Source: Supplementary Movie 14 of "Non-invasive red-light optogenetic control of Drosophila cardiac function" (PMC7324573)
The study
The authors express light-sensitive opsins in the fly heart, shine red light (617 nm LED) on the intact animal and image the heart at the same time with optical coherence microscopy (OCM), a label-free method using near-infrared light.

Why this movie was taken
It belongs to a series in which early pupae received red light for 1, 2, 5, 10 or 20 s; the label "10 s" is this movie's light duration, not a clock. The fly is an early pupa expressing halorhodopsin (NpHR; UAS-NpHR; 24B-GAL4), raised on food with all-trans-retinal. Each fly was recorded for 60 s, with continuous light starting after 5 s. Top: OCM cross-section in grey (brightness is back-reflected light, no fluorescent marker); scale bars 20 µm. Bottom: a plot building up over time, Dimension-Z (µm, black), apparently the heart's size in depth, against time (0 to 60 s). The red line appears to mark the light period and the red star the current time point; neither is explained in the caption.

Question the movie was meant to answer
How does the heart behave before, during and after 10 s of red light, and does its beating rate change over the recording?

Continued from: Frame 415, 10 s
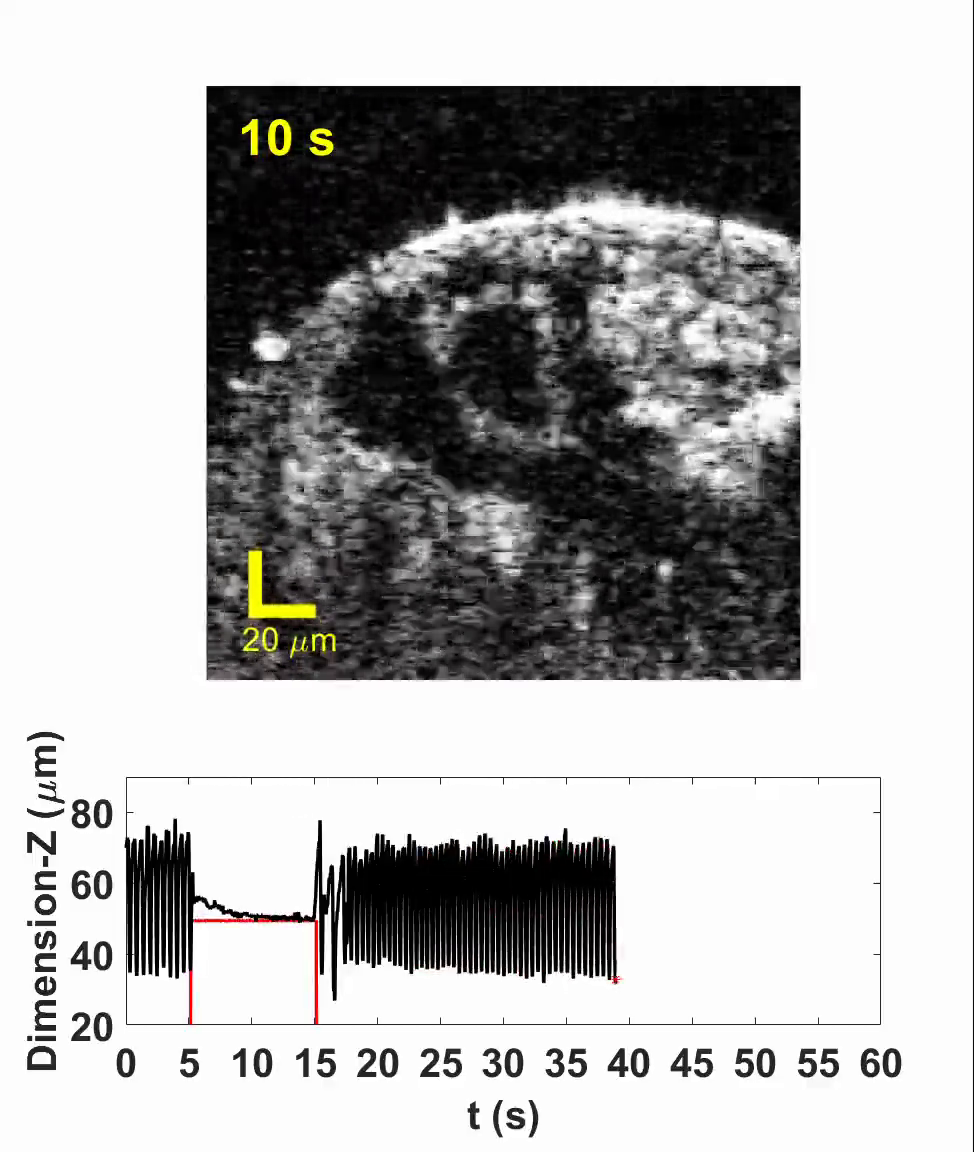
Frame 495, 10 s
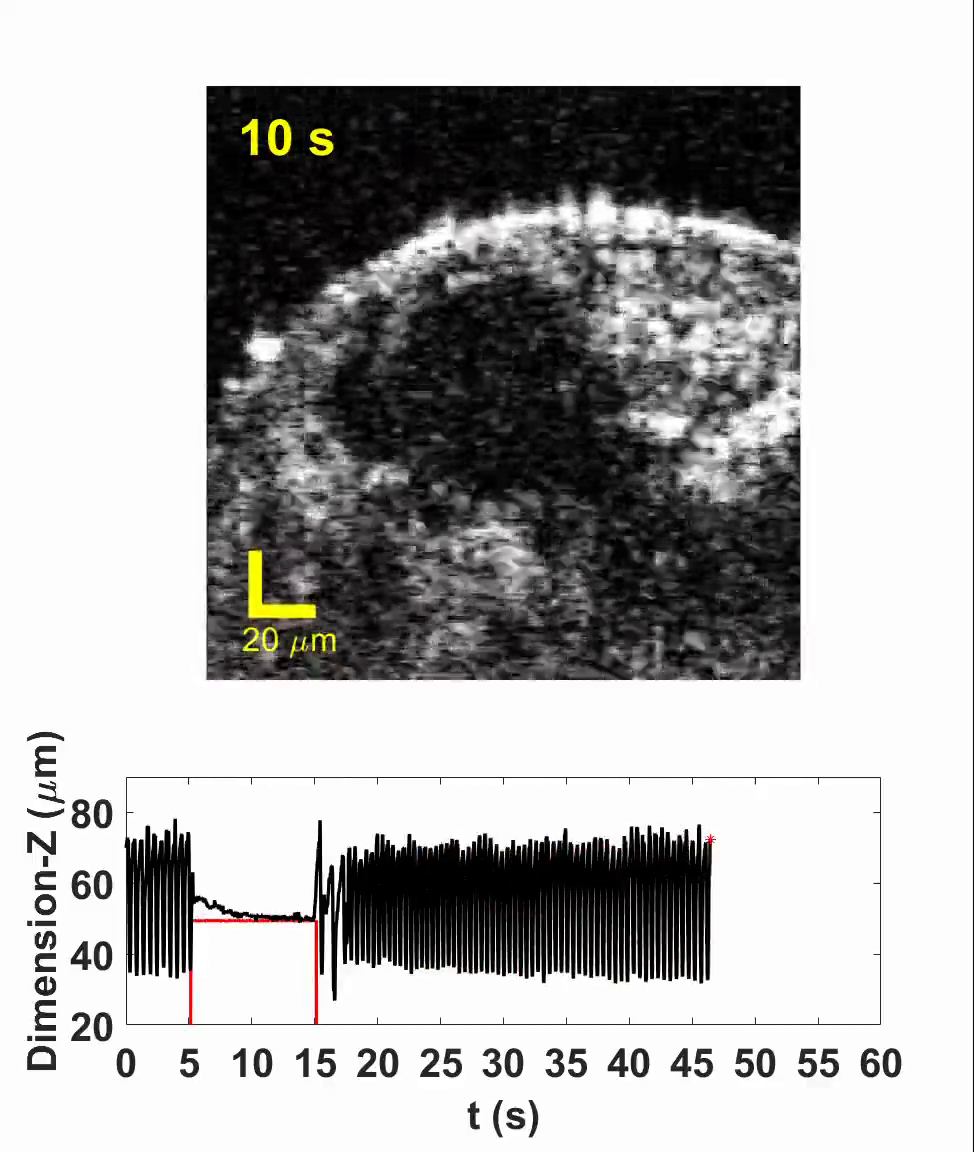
The heart now fills more fully as well as squeezing deeply. From about 40 s, diastolic openings rise from roughly 71-73 to 73-76 µm, back within the pre-light range, while systolic troughs stay near 32-34 µm. The last note credited the restored stroke to stronger shortening alone; fuller relaxation or filling now adds to it. The heart is currently in diastole near 73 µm, its wall spread outward until the lumen takes up most of the dark space that surrounds the contracted ring.

The beat continues to slow, from nearly 2.1 to about 2.0 per second, so a longer cycle could be giving the tube more time to fill, and greater stretch could help sustain the strong squeeze. However, the larger openings appear within a beat or two, while the rate drifts only gradually, so slow ionic recovery alone would not predict the step. A change in venous return, or in the muscles that hold the heart open, is also possible. The rhythm stays regular, with no late arrest.

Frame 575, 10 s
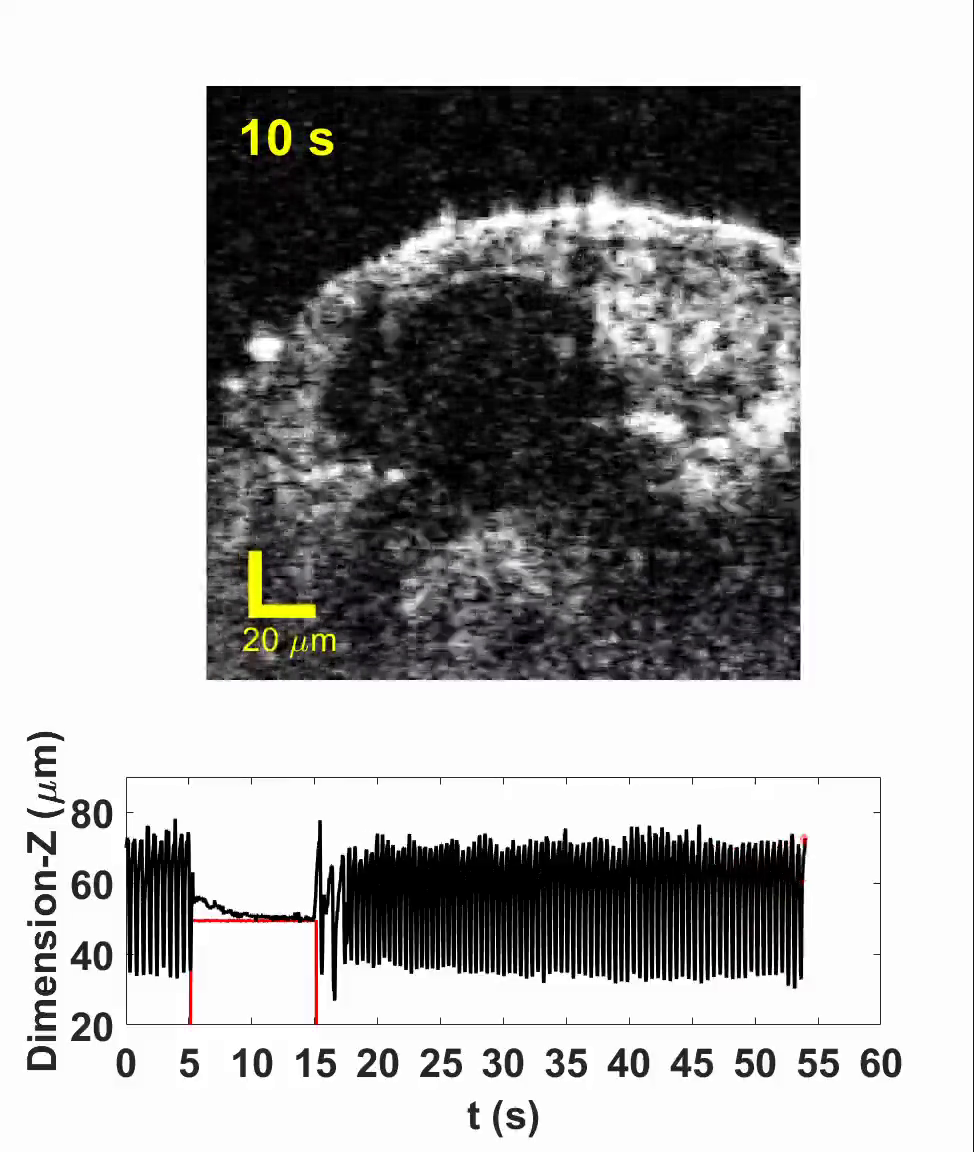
The heart keeps beating regularly some 39 s after the light, but its fuller filling was temporary. Diastolic openings fall back from about 73-76 to 71-72 µm by roughly 48 s, so my last note's rise was a bout of several seconds rather than a further step in recovery. Such a reversible change fits shifting venous return, body-wall tension or pull from the supporting muscles better than steady ionic repair. The rate gives the same hint: it holds near 2.0 per second while the openings shrink, so cycle length alone does not set how far the heart fills.

Systole stays at about 33-34 µm as the openings shrink, which argues against extra stretch being needed to sustain the strong squeeze. Near 53 s, two contractions reach about 30-31 µm around a slightly taller opening, and the next reopening is a little lower. The beat therefore becomes briefly uneven in size but not in timing, perhaps from beat-to-beat calcium or filling variation; this is too short to call a late NpHR effect. The heart is now refilled to about 73 µm.

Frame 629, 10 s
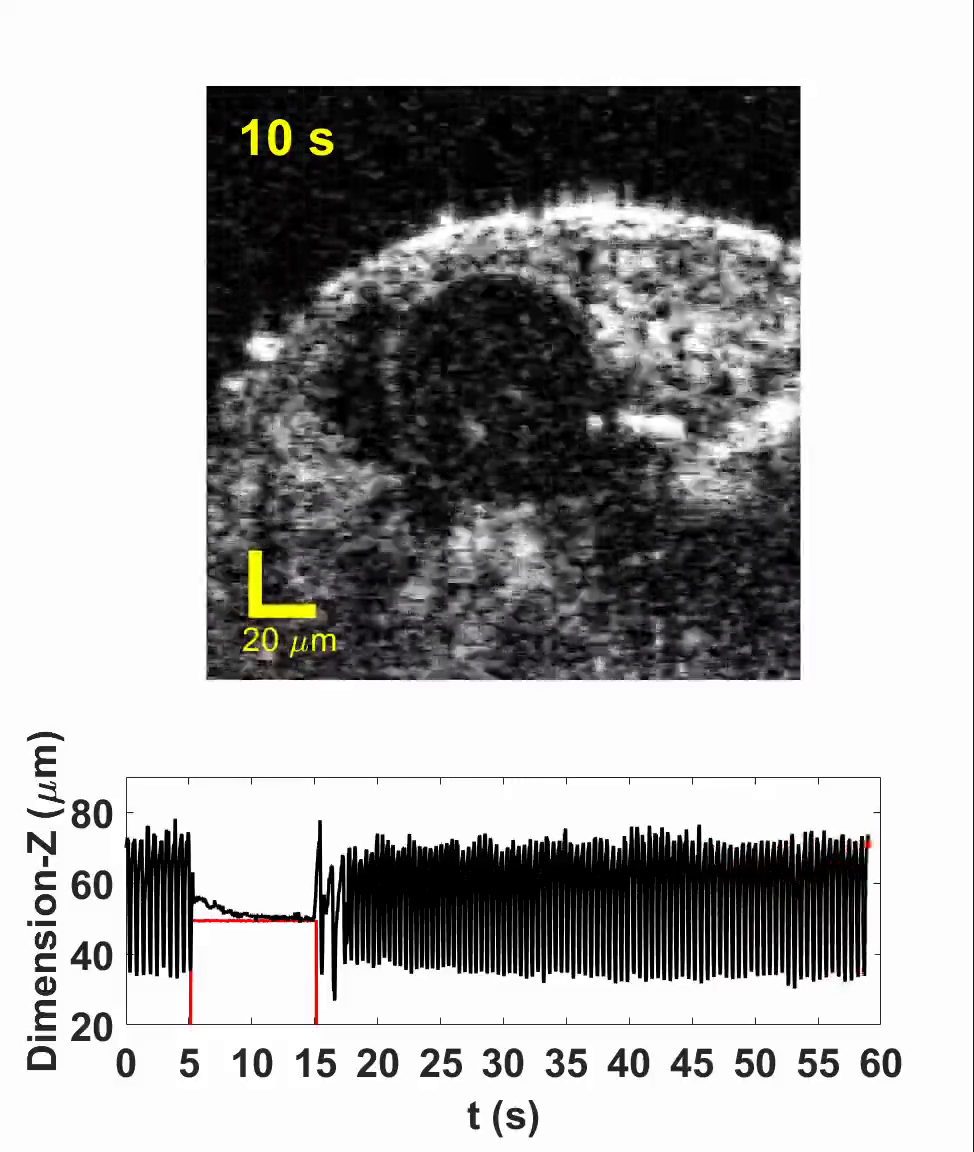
The heart ends the recording in a steady rhythm, about 44 s after the light. The uneven beats near 53 s led to no pause or second arrest, which favours ordinary beat-to-beat variation over a late NpHR effect. Diastolic openings drift back up to about 72-75 µm while systole stays near 32-34 µm. Filling thus wanders by a few micrometres with little change in the squeeze, probably through venous return or muscle tension around the tube.

The heart is now near full diastole, about 71 µm deep and just past a peak. Its side wall lies where it lay in diastole before the light, with the same narrow dark strip, probably hemolymph, outside it. Width has therefore recovered along with depth, and the arrest has left no visible change in the relaxed tube.

Overall, the light produced a reversible arrest followed by an overshoot in rate, from 1.9 per second before the light to nearly 2.4 at its peak, which then faded slowly. The heart now beats about 2.0 times per second, still some 6% above its short baseline. Whether that last difference is incomplete recovery or ordinary drift cannot be told from 5 s of baseline.

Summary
The fly heart is a muscular tube whose myogenic pacemaker drives calcium-triggered contraction, moving hemolymph along the body. NpHR, a light-driven chloride pump expressed in this muscle, should hyperpolarise it below threshold. Before light (0-5 s), the heart beats about 1.9 times per second, from roughly 72-78 µm in diastole to 34 µm in systole. Beating stops within about one beat of light onset. The arrested tube is relaxed but flattened: it keeps nearly its diastolic width, about 60 µm, while its ventral wall lifts and depth settles from 55 to 50 µm. When light ends at about 15 s, the heart swells to 78 µm, makes a few irregular beats, one squeezing to 27 µm, and is regular again by about 17.5 s. The rate overshoots to nearly 2.4 per second, then eases to about 2.0 by the end. Contractions are at first shallower, to 36-40 µm, then regain baseline depth by about 30 s. Beating continues to the last frame near 59 s, with brief unevenness in stroke near 53 s but no second arrest.

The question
The movie answers both parts. The heart beats regularly before light, stays arrested for essentially all 10 s, and resumes within a fraction of a second. Its rate does change: 1.9 per second before, zero in light, 2.1 rising to nearly 2.4 by about 20 s, then 2.2-2.3 near 30 s, 2.1 near 37 s and 2.0 from about 45 s onward. This is an overshoot with slow recovery, ending about 6% above a baseline only 5 s long, so complete return is not shown. Companion recordings suggest the overshoot grows with light duration: little after 1 s, clear after 5 s and largest after 20 s, from about 1.8 to 2.7 per second. Without an opsin-free or retinal-free control, this movie alone cannot assign the arrest to NpHR, although NpHR light is known to hyperpolarise and stop the larval fly heart (PMC6789470).

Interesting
First, the heart stops wide but shallow. A held contraction would narrow it both ways, so the muscle is probably relaxed and has lost beat-driven filling or an outward pull on its ventral wall. 24B-GAL4 may silence supporting muscles too, and cutting alary muscles can collapse the heart in other insects (PMC10822924). The flattening is clear, the cause uncertain. Restricting NpHR to cardiomyocytes with Hand- or tinC-GAL4, or cutting the alary muscles, would separate these.

Second, the heart restarts by swelling to 78 µm before squeezing, as it also does in the companion 1 s and 5 s recordings. A contraction elsewhere may push hemolymph into this segment, or recovering muscles may pull it open. I am confident of the swelling, not of its source. Imaging several segments at once, with a calcium reporter whose excitation spares NpHR, would show where the first beat starts.

Third, the pacemaker runs fast for tens of seconds after the light, while systole deepens from 36-40 to about 34 µm over 10-15 s. The slow fading, and the larger overshoot after longer light, fit an ionic load such as chloride being cleared; calcium-store refilling or longer cycles could restore the squeeze. The rate and depth changes are firm, the mechanism speculative. Chloride and calcium imaging across light durations, with retinal-free controls, would test it.

